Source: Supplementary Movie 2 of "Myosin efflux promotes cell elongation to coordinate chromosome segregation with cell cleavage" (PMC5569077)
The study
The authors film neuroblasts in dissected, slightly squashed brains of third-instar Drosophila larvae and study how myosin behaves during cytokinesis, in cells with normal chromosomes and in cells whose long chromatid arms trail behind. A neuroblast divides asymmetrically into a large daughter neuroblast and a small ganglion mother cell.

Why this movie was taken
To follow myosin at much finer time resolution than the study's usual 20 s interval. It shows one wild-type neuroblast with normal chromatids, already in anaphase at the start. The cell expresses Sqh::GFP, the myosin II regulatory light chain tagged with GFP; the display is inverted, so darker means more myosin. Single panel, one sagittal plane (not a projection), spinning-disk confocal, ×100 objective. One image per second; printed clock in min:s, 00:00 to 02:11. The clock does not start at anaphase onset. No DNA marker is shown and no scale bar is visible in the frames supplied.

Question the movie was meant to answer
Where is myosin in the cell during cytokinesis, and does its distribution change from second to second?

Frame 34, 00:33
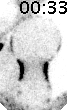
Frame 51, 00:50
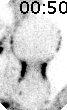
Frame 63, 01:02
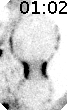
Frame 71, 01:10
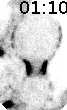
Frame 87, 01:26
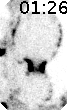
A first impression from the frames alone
The neuroblast lengthens along the division axis while myosin arcs occupy its flanks. Frames: the lobe is slightly wider than long at about 00:33 and clearly longer than wide by about 01:43-02:11, with arcs lying on its lateral cortex throughout. Its flank looks narrower and straighter on the covered side where the arc is densest (about 01:26-01:43). Inference: lateral actomyosin could squeeze the sides and extend the cell along its axis, moving the poles and whatever trails behind chromosomes away from the furrow. Squashing, neighbour pressure, tilt or drift could also change the outline, and the clock hides part of the pole.

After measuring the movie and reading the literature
Dividing fly stem cell lengthens as myosin spreads
In this one filmed cell, the future fly neural stem cell becomes longer and slightly narrower while myosin spreads over its sides, as the paper already reports for normal cells; whether the myosin causes it cannot be told from the movie.

The movie cannot test whether lateral myosin squeezes the cell: there is no ablation, inhibition, membrane marker or volume, and the timing tests that could be run do not favour arcs as sole driver. What is seen, in one cell, is a real change of shape.

As myosin spreads from the cleavage ring over the flanks, the future neuroblast lengthens. With clock digits masked, pole-to-ring-top distance grows from about 46 to 54 px between 0:34 and 2:09, and pole-to-ring-centre from 53 to 59 px. Width from right edge to left myosin ridge falls from about 52 to 48.5 px. The lobe goes from about 0.89 to 1.1 in length over width. The pole moves much further than the ring, so drift is not the cause, and odd and even frames agree.

Several measurements speak against simple squeezing. By 1:32 length has grown about 10% while ridge width has barely changed. A first increase, by frame 19, comes while both arcs are still faint; length then pauses while the right arc doubles. Elongation follows elapsed time better than arc intensity, and its rate does not follow arc level. The right arc fades during late narrowing. However, my alternative order, lengthening first and narrowing later, also has evidence against it: the inner edge of the left flank gives an earlier, non-monotonic narrowing, though that edge shifts as the arc brightens. Furrow-driven flow of cytoplasm into a lobe with restrained flanks is my best explanation, and is inference. Tilt in a single plane of a squashed brain remains possible.

Of four other movies opened, one supports the finding. Movie 1's normal cell shows its pole-side outline advancing during cortical myosin enrichment and receding afterwards, but the clock blocks direct length measurement and chord length shows no trend. Its trailing-chromatid cell elongates strongly by eye. The one pbl mutant cell does not obviously elongate by eye. The remaining two are not clean tests.

The source paper already states that cortical enrichment in normal cells correlated with slight elongation of both daughters, plots the ratio for 38 normal neuroblasts (Fig. 2h) and the smaller daughter over time, rising before efflux (Fig. 2k). It attributes strong elongation with trailing chromatids to lateral ring contraction, backed by Pebble genetics. Fig. 3 shows this cell's myosin but not its shape. A later paper reports slight GMC elongation with Pbl-B-driven cortical myosin. Only second-by-second dimensions of one cell are left as new. The finding is real and already in the source paper.

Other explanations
1. Purely passive extension from furrow closure, arcs incidental, about 20%. For: early length rise with arcs still low; rate does not follow arc level; ellipse-estimated sagittal area grows about 10% (inference). Against: late narrowing while length grows; paper's pbl genetics. Not testable here, because the automatic furrow-width trace was unstable. 2. Tilt, focus change, squashing or neighbour pressure, about 12%. For: one plane, squashed preparation, left flank against tissue. Against: gradual pole shift; compatible change in a maximum projection of another cell. 3. Measurement artefact (arc brightening, clock), about 3%: inflates the inner-edge ratio but not pole-to-ring length. 4. Image drift: rejected, pole and ring move differently.

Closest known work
Nearest: PMC5569077 (source, opened), same movie and same statement of slight elongation with cortical myosin; left as new is only the 1-s neuroblast length and width in one cell. PMC10238489 (opened by passages): Pbl-B drives polar cortical myosin; enrichment associated with slight GMC elongation; differs in focus on GMC and furrow position. PMC5680339 (opened by passages): earlier anaphase myosin flows and unequal cortical expansion; differs in stage. Kotadia et al. 2012, cited by the paper, not found in search, not opened. PMC4631508 (abstract in search only): exocyst and anaphase elongation in spermatocytes.

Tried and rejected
Checks failed on edge code, fixed in a check. Pole detection in Movie 1 failed under its clock (constant y=17), replaced by outline position at fixed rows. Chord lengths (8 px Movie 1, 6 px Movie 2) were noisy and showed no clear trend in Movie 1. Furrow width by dark-blob extent was unstable. Cytoplasmic lobe bottom was biased by haze. Pbl and trailing-chromatid cell shapes were judged by eye only.

